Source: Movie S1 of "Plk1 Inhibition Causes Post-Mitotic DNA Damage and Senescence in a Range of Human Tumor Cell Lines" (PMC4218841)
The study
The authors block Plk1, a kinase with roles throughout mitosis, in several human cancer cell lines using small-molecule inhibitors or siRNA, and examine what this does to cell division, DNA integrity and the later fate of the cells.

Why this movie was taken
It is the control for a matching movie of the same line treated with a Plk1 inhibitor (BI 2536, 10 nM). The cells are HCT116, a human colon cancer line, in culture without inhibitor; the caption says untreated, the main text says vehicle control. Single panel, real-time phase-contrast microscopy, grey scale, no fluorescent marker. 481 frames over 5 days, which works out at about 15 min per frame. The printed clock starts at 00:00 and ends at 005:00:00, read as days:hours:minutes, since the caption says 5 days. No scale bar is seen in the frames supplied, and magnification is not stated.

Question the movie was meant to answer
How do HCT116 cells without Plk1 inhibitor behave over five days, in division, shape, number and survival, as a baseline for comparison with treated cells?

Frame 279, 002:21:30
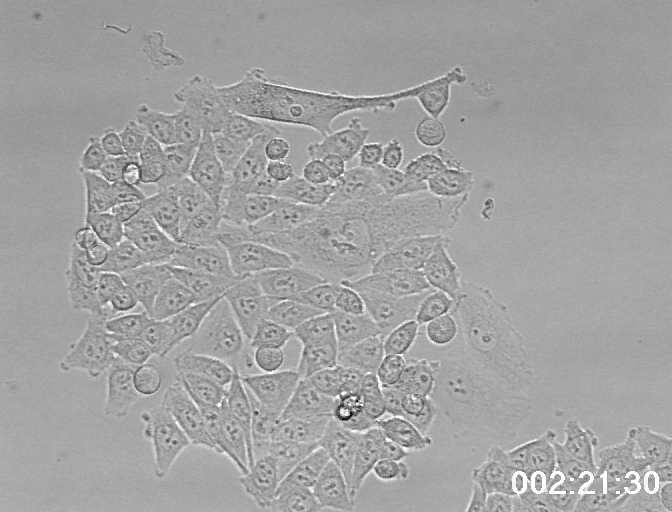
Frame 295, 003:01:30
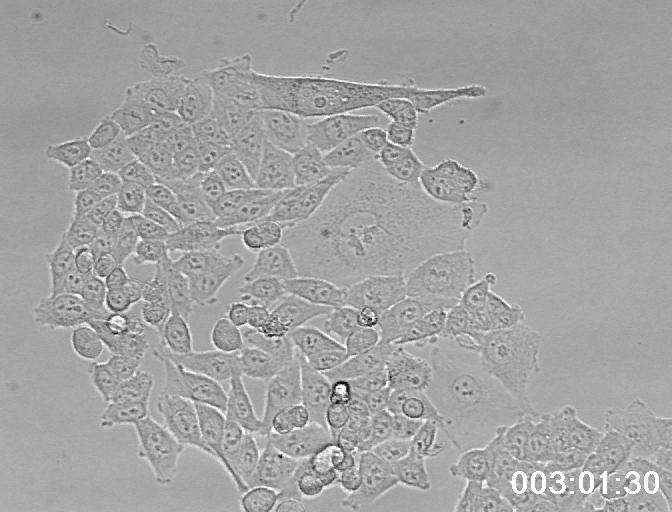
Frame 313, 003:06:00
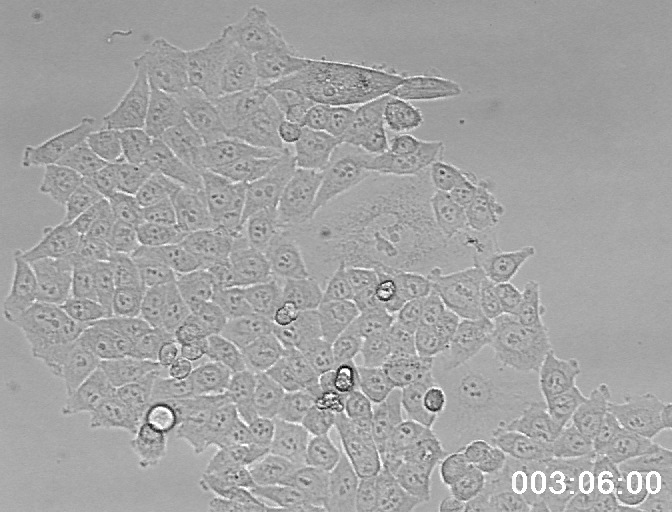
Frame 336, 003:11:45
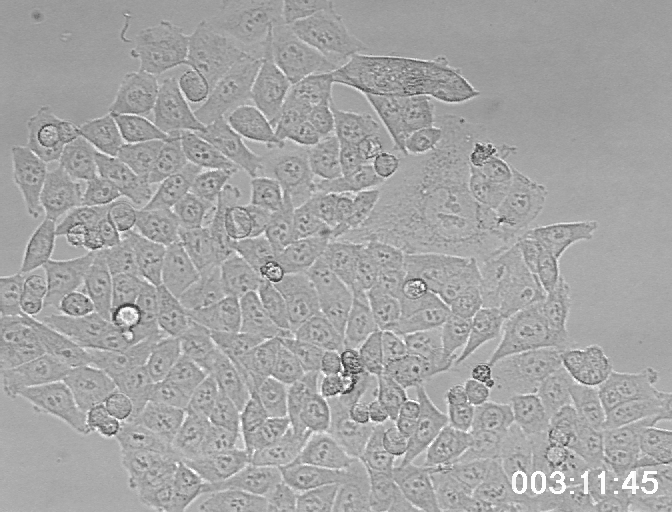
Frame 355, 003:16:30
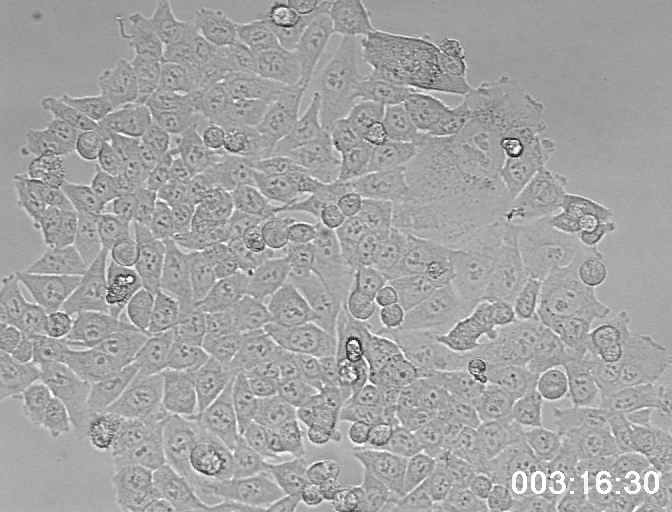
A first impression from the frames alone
A probable third non-dividing cell that never became a giant, with one compact round nucleolus and dark granules. The notes follow two giants as the early non-dividers. A moderately enlarged cell next to the corpse group recurs in the close-ups from about 002:20:30 to at least 004:06:45. It has one dark, round nucleolus, where most neighbours have several small irregular ones, and dark cytoplasmic granules. It is flat or low in every sampled frame while its neighbours divide around it, for well over one local cycle. A single prominent nucleolus and granular cytoplasm are often described in senescent or nucleolar-stressed cells. Granules beside corpses could also be ingested apoptotic material or lysosomes. If it is arrested, visible size would underestimate the non-dividing fraction in the control. Identity between sampled frames is inferred from position and nucleolar shape.

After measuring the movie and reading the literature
Non-dividing cell traced to likely three-way division
In an untreated colon cancer culture, one modest-sized cell did not divide for at least three days, and it and two flat neighbours that also were not seen to divide appear to be the three descendants of one mother that probably split into three.

First, what is missing: chromosomes, p53/p21, DNA synthesis and beta-gal cannot be seen in this movie, and only one family was followed. Cause and senescence are untested.

The first reader saw a modest cell with one dark nucleolus that seemed not to divide, and asked whether it was one cell. It is. Tracking the nucleolus at full rate shows one cell from frame 186 to the end at 481, about 74 h, with no rounding or cleavage. A neighbour covers it briefly at 471-473 and the same nucleolus returns. Two of two sisters born beside it at frame 164 divided again after about 14.5 and 15-16 h, so it missed at least four local cycles.

Traced back, it was probably born at frame 124, when one round mother became three bodies within 15 min, all spreading as nucleated cells. This link passes through frames 182-187, where a dividing pair covers it. Position supports continuity; the change from one nucleolus before to several lobes after speaks against it. The other two bodies appear to merge at 177 and split again at 181-182; overlap is not excluded. Both products became flat and were not seen to divide for about 38 h at sampled frames. Whichever way the covered frames are read, all three non-dividers descend from the same mother: 3 of 3.

The nucleolus shrinks from about 40 to 14 px and more than doubles in contrast; neighbouring blobs keep their contrast, though they also lose about a third of their area. Before about frame 260 it was paler than most neighbours. Two of three relatives keep several nucleoli, so this is not shown to mark arrest. The granules are visible, but barely above background by count, and no corpse uptake was found.

Best explanation: arrest after spontaneous abnormal segregation, with ordinary inherited-damage quiescence a serious rival. Arrest after multipolar division and fusion between its daughters are described in HCT116 after induced genome doubling, and kin-correlated spontaneous arrest in RPE1. What is left is one spontaneous case with a nucleolar time course. The source passages and the two figures opened do not mention it, though vehicle beta-gal is not zero; Figure 1 was not opened. The treated movie, sampled only, shows mostly multi-nucleolar giants.

Verdict: observation confirmed; the claim that size underestimates the non-dividing fraction is supported by this one cell; nucleolar stress, senescence and cause are untested.

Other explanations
1. Missed division or cells swapping place: about 5-7%. For: brief cover at 182-187 and 471-473. Against: nucleolus continuous elsewhere, no cleavage.
2. Ordinary spontaneous quiescence from damage inherited from the mother, without tripolar segregation: about 35%. For: known in unperturbed cells and correlated between sisters. Against: three bodies at frame 124. This movie cannot exclude it.
3. Nucleolar stress as primary cause: about 7%. For: single, rounding, shrinking, darkening nucleolus. Against: it stands out from neighbours only from about frame 320, after several missed cycles; 2 of 3 relatives lack it.
4. Focus or crowding explains the compaction: about 15% for the area trend. For: neighbour blob area also falls by about a third. Against: neighbour contrast is flat while the target's doubles.
5. Granules are ingested corpse material: about 10%. For: corpses are close. Against: no engulfment found, count marginal. Lysosomes or lipid are as likely; untested.

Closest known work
PMC13267767 (opened, passages read), the nearest: 158 HCT116 lineages after induced genome duplication; arrest or death mainly follows multipolar segregation, and daughters of such divisions often fuse. Same: cell line, multi-way split, apparent fusion, arrest. Differs: duplication was induced and chromosomes were fluorescent; here the culture is undisturbed and there is one family. Left as new: only the spontaneous single case and its nucleolar time course.
PMC5364389 (opened, passages read): unperturbed hTERT-RPE1; p53-p21 arrest in daughters after damage in the mother's S phase, correlated between sisters. Same: spontaneous arrest shared by kin. Differs: cell type, no tripolar division.
PMC13325660 (abstract only): spontaneous viable multipolar mitosis in cancer cells.
PMC12748510 (abstract only): fewer, larger nucleoli in senescence; here one nucleolus that shrinks.
PMC12678568 (abstract only): nucleolar fragmentation in senescent MCF-7, the opposite direction.

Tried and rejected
Round-cell (Hough) counting for a population cycle time was too noisy; colony area doubles in about 21 h but mixes growth with spreading, so one followed sister pair was used. Granule counting gave only a marginal excess. The possibility that the target was a daughter of the 181-182 division was considered and not fully excluded: position favours the older cell, nucleolar lobing argues against. Origin of the two large upper giants was looked at and not resolved. The compact nucleolus as a general marker of arrest was dropped because 2 of 3 relatives do not show it. First script failed on an import.

